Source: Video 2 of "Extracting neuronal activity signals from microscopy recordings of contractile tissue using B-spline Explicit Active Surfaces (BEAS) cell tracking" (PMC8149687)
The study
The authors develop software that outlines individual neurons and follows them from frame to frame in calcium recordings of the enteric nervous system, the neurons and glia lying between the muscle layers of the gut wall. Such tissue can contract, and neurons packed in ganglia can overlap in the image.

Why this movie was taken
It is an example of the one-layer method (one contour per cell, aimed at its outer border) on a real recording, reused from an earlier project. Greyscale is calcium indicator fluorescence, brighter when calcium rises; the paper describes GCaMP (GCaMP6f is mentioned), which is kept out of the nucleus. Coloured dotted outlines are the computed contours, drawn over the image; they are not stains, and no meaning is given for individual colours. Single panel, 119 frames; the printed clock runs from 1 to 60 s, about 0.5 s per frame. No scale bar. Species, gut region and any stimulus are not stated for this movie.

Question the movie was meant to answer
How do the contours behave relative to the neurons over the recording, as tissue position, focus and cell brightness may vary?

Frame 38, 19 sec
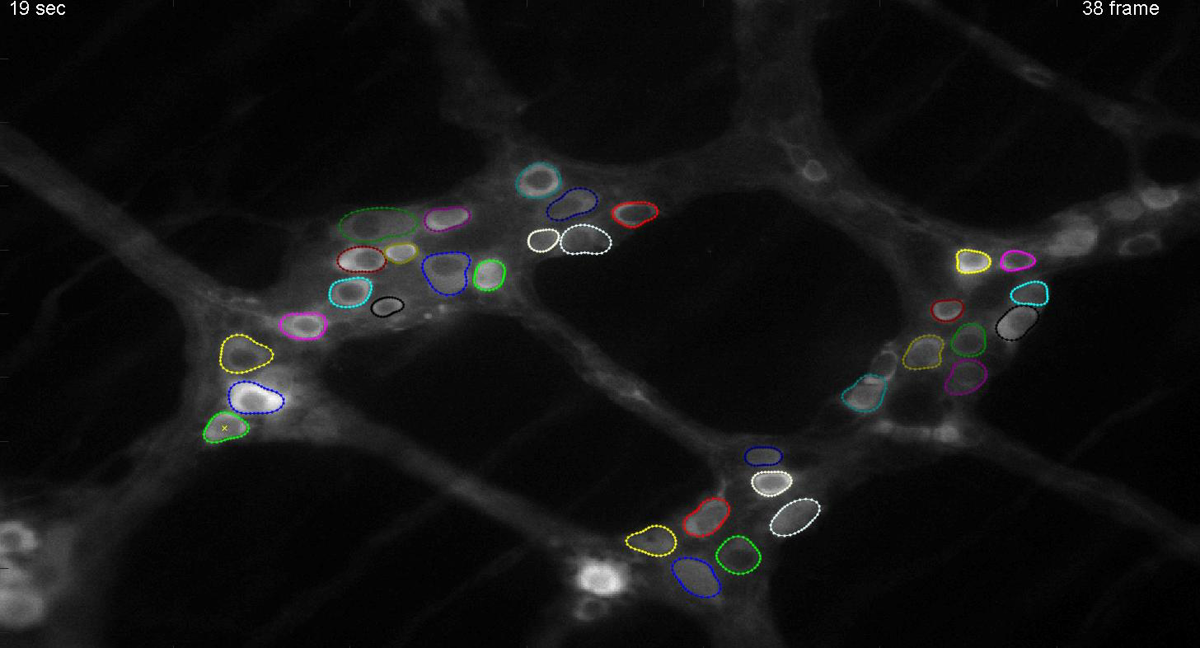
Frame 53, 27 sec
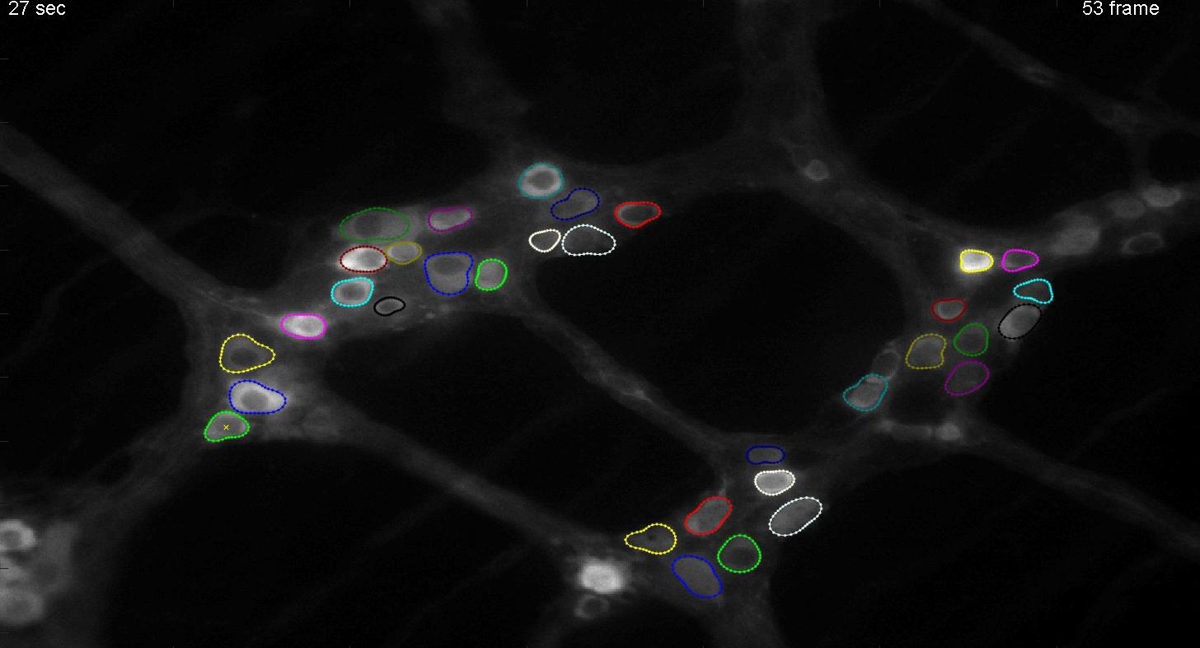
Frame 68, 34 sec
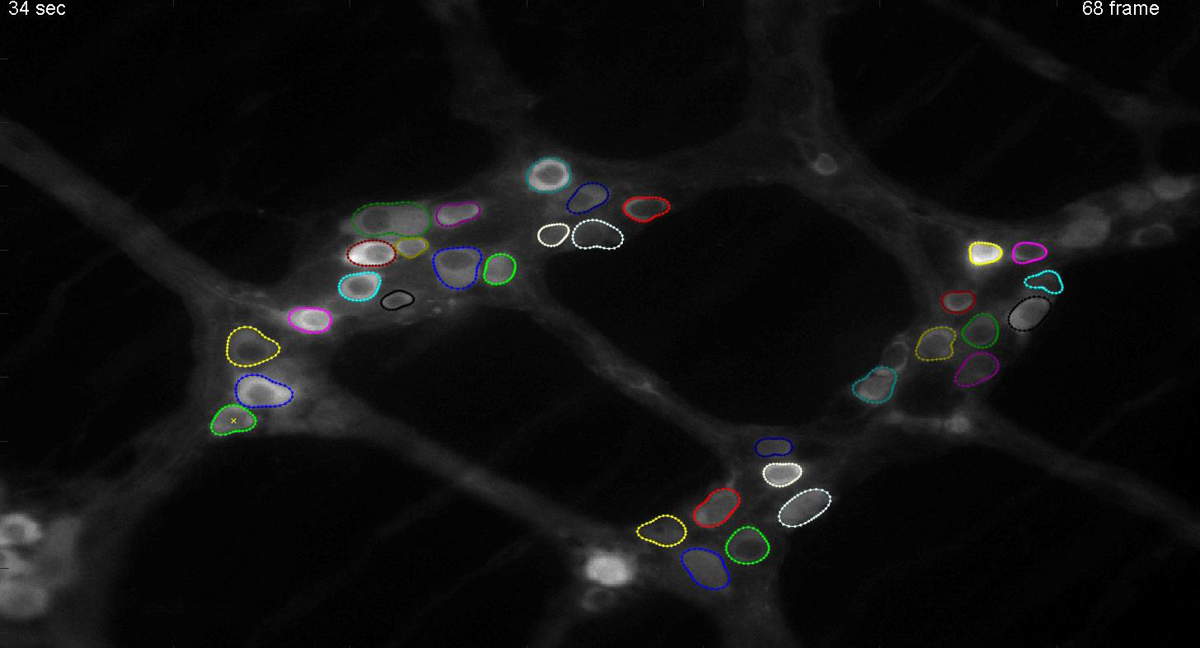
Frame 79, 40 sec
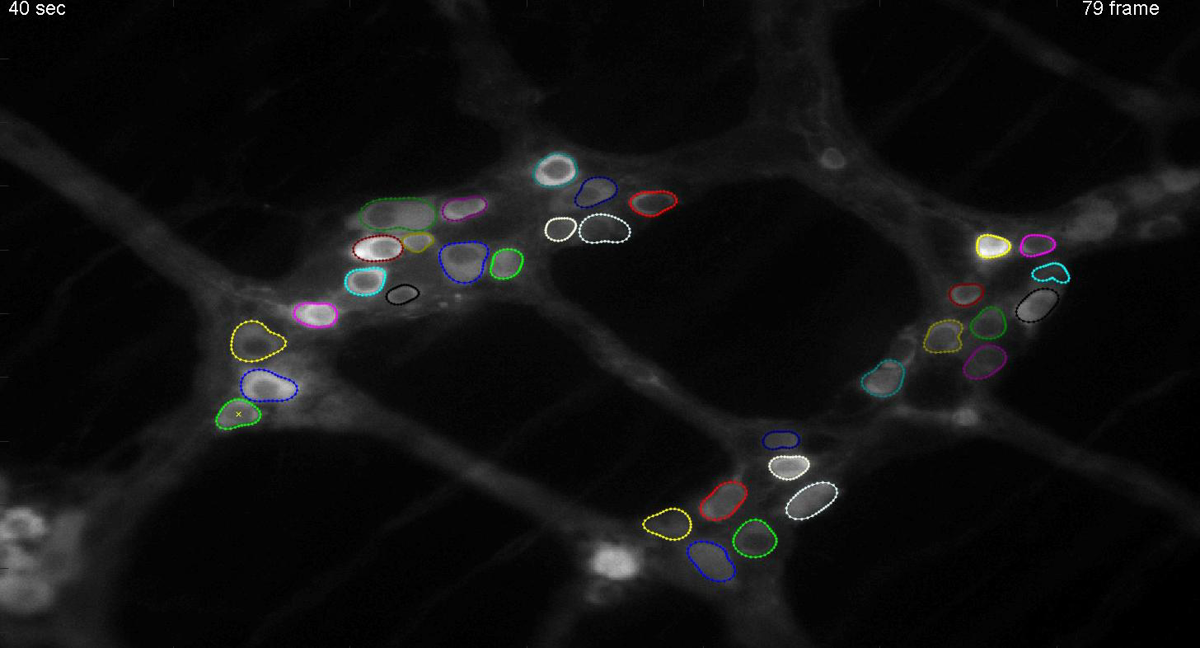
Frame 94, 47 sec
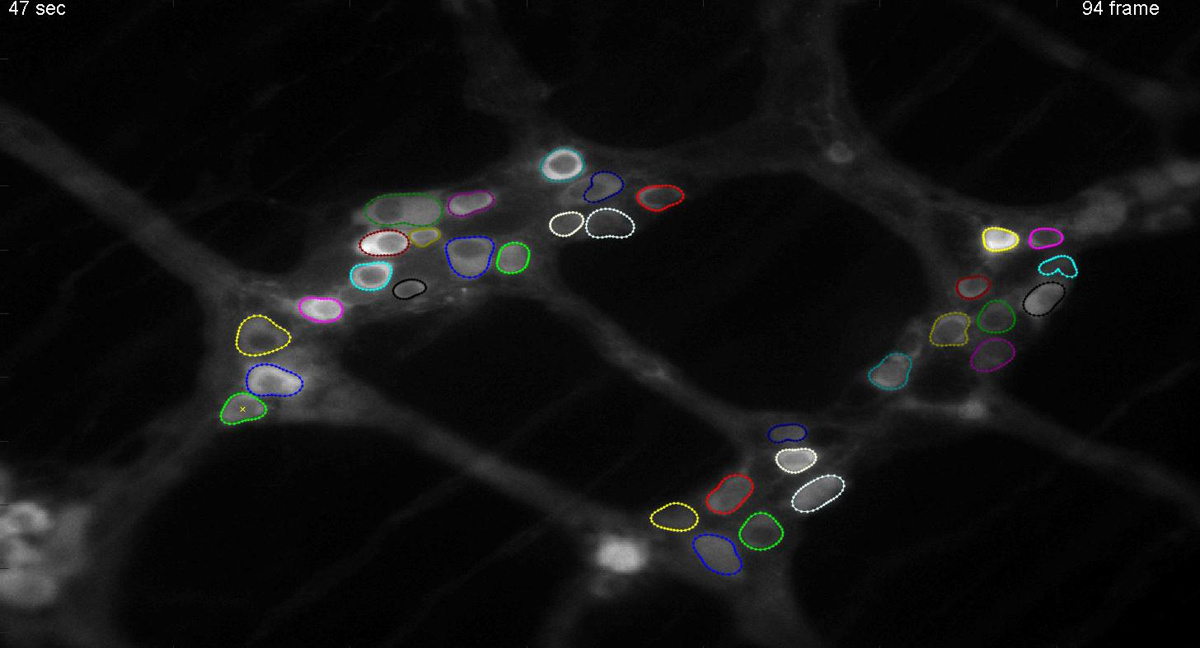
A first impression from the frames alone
Near-simultaneous calcium rise across separate ganglia that settles into a plateau lasting more than 30 s. Seen: after a quiet first 12 s, neurons in separate ganglia leave baseline within about three seconds of each other. The strongest reach about three to four times their starting level relative to the neuropil by about frame 48 and stay high to the end, with no repeated transients. Known: brief firing gives GCaMP signals that fall within seconds, whereas slow synaptic excitation in enteric neurons can outlast its trigger. Inference: a stimulus or agent reaching all the cells, slow network excitation or prolonged depolarisation fits better than one burst. The background names no stimulus, so the cause is unexplained.

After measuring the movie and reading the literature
Gut neurons brighten together, probably after added potassium
Thirteen of 22 sampled cells, in three groups of gut neurons, brightened within seconds of each other and stayed bright to the end of the movie, most likely because of the high-potassium solution used in this paper's matching recordings.

Part of the observation holds. Of 22 sampled regions, 13 brighten and are still raised at the end: six of eight in the upper-left ganglion, five of six in the lower and two of five in the right, but neither of two in the lower-left. Without correction for the movie's changing display scale the count is nine, with only one in the right ganglion. 'All the ganglia' is therefore too wide, and 'three to four times by frame 48' fits two cells. The nine clearest cells begin to rise over about four seconds. No later transient appears in any of the 13; a 10% event would have been seen.

Imaging faults do not explain the main effect. The tissue defocuses at frames 19-22, and sharpness goes on drifting afterwards, so small changes are uncertain. But 12 of 22 regions pass with the baseline taken after the defocus, none of 15 fibre or neuropil patches do, and the best cells triple in raw grey value.

The cause is not shown in the movie. No stimulus marker, raw trace, blocker or voltage record exists for it, so none of the decisive tests can be run. The supplement offers the likely answer: its Table 1 lists 2 Hz, one-layer, Wnt1xGCaMP3 mouse recordings stimulated with high-K+ Krebs and noted for sudden intensity change and movement. This movie matches in rate, method and behaviour, but the table does not name files, so the link is inferred. Video 3, 'during stimulation', shows a similar lasting rise; Video 4 does not, though it covers only about 10 s. Sustained calcium during raised K+ is well known.

Two results count against a simple bath stimulus. Nine of 22 regions show no lasting rise. And the near-simultaneous onset is weak evidence, since my test for a travelling wave would have missed one crossing the field in 8 frames about five times in six. A motor complex, which can leave a 20-30 second plateau in Wnt1-GCaMP3 colon, therefore remains the main biological rival, although its fast early rise and fall is not seen in most strong cells here. Focal electrical stimulation gave much smaller signals in the same group's work.

Fig. 2B shows the same ganglion only as a tracking still; Figs. 1, 3, 4, 6 and 7 do not plot the plateau. The first reader's 'agent reaching all the cells' is partly supported as to an agent, not as to all the cells. I rate the finding ordinary.

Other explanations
1. Motor complex or slow synaptic network excitation: about 9%. For: PMC4639702 (opened) reports prolonged activity of many neurons over about 10 s and a 20-30 s plateau phase. It spread slowly between ganglia; my failure to find a wave is not evidence against that, because power was only 0.17 for a wave crossing the field in 8 frames and 0.28 for 12. Against: there the summed signal rose and fell quickly before the plateau, whereas most strong cells here climb and hold.
2. Another bath-applied agonist: about 5%. Same kinetics expected; the table names only high K+.
3. Focus, drift or display scaling as the whole cause: about 4%. For: a real defocus, continuing sharpness drift and varying display scale. Against: 12 of 22 regions pass with a post-defocus baseline, 0 of 15 control patches pass, and raw values triple in the best cells. It can explain some of the 1.2-1.5x changes.
4. Focal electrical stimulation: about 2%. The same group's 20 Hz, 2 s trains gave mean amplitudes of 0.3-0.4 F/F0.
5. Repeated frames: none; frame differences are never near zero.

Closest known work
Nearest in explanation: PMC7711227 (opened), a review: elevated K+ raises neuronal calcium for the duration of treatment; mainly cultured neurons.
Nearest in appearance: PMC4639702 (opened), Wnt1-GCaMP3 colon: many neurons active over about 10 s, then a 20-30 s plateau; differs in slow propagation and an early fast rise and fall.
PMC4732685 (opened): local high K+ activates transplanted enteric neurons (Fluo-4); no multi-ganglion plateau in the passages read.
PMC6391068 (opened): same Leuven group, Wnt1|GCaMP3 colon, 2 Hz, gravity-fed superfusion, focal electrical trains, small transients; a possible source project, unproven.
PMC9232139 (opened): slow EPSPs last up to 100 s but often suppress fast-EPSP-evoked firing.
PMC5816811 (opened): nothing on a plateau found.
Left as new: nothing established; only the uneven response of neighbouring cells is open.

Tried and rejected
- Absence of a wave as evidence for synchrony: withdrawn. Plane fit was negative (p about 0.5, n = 9), but the power test shows it would miss all but very slow waves (0.76 at 24 frames).
- 'All ganglia': narrowed after counting by ganglion.
- 'Focus alone recovers by frame 25': narrowed, since sharpness kept drifting.
- Fall of the lower unoutlined cell after frame 41 as a full transient: not accepted, because strands and silent cells dim together; after correction it still eases from 2.3x to 1.95x.
- 14-patch gain reference: replaced by five bright in-focus patches.
- A check ran out of memory on Video 4; repeated on every tenth frame.
- Searches in checks gave no closer published match.

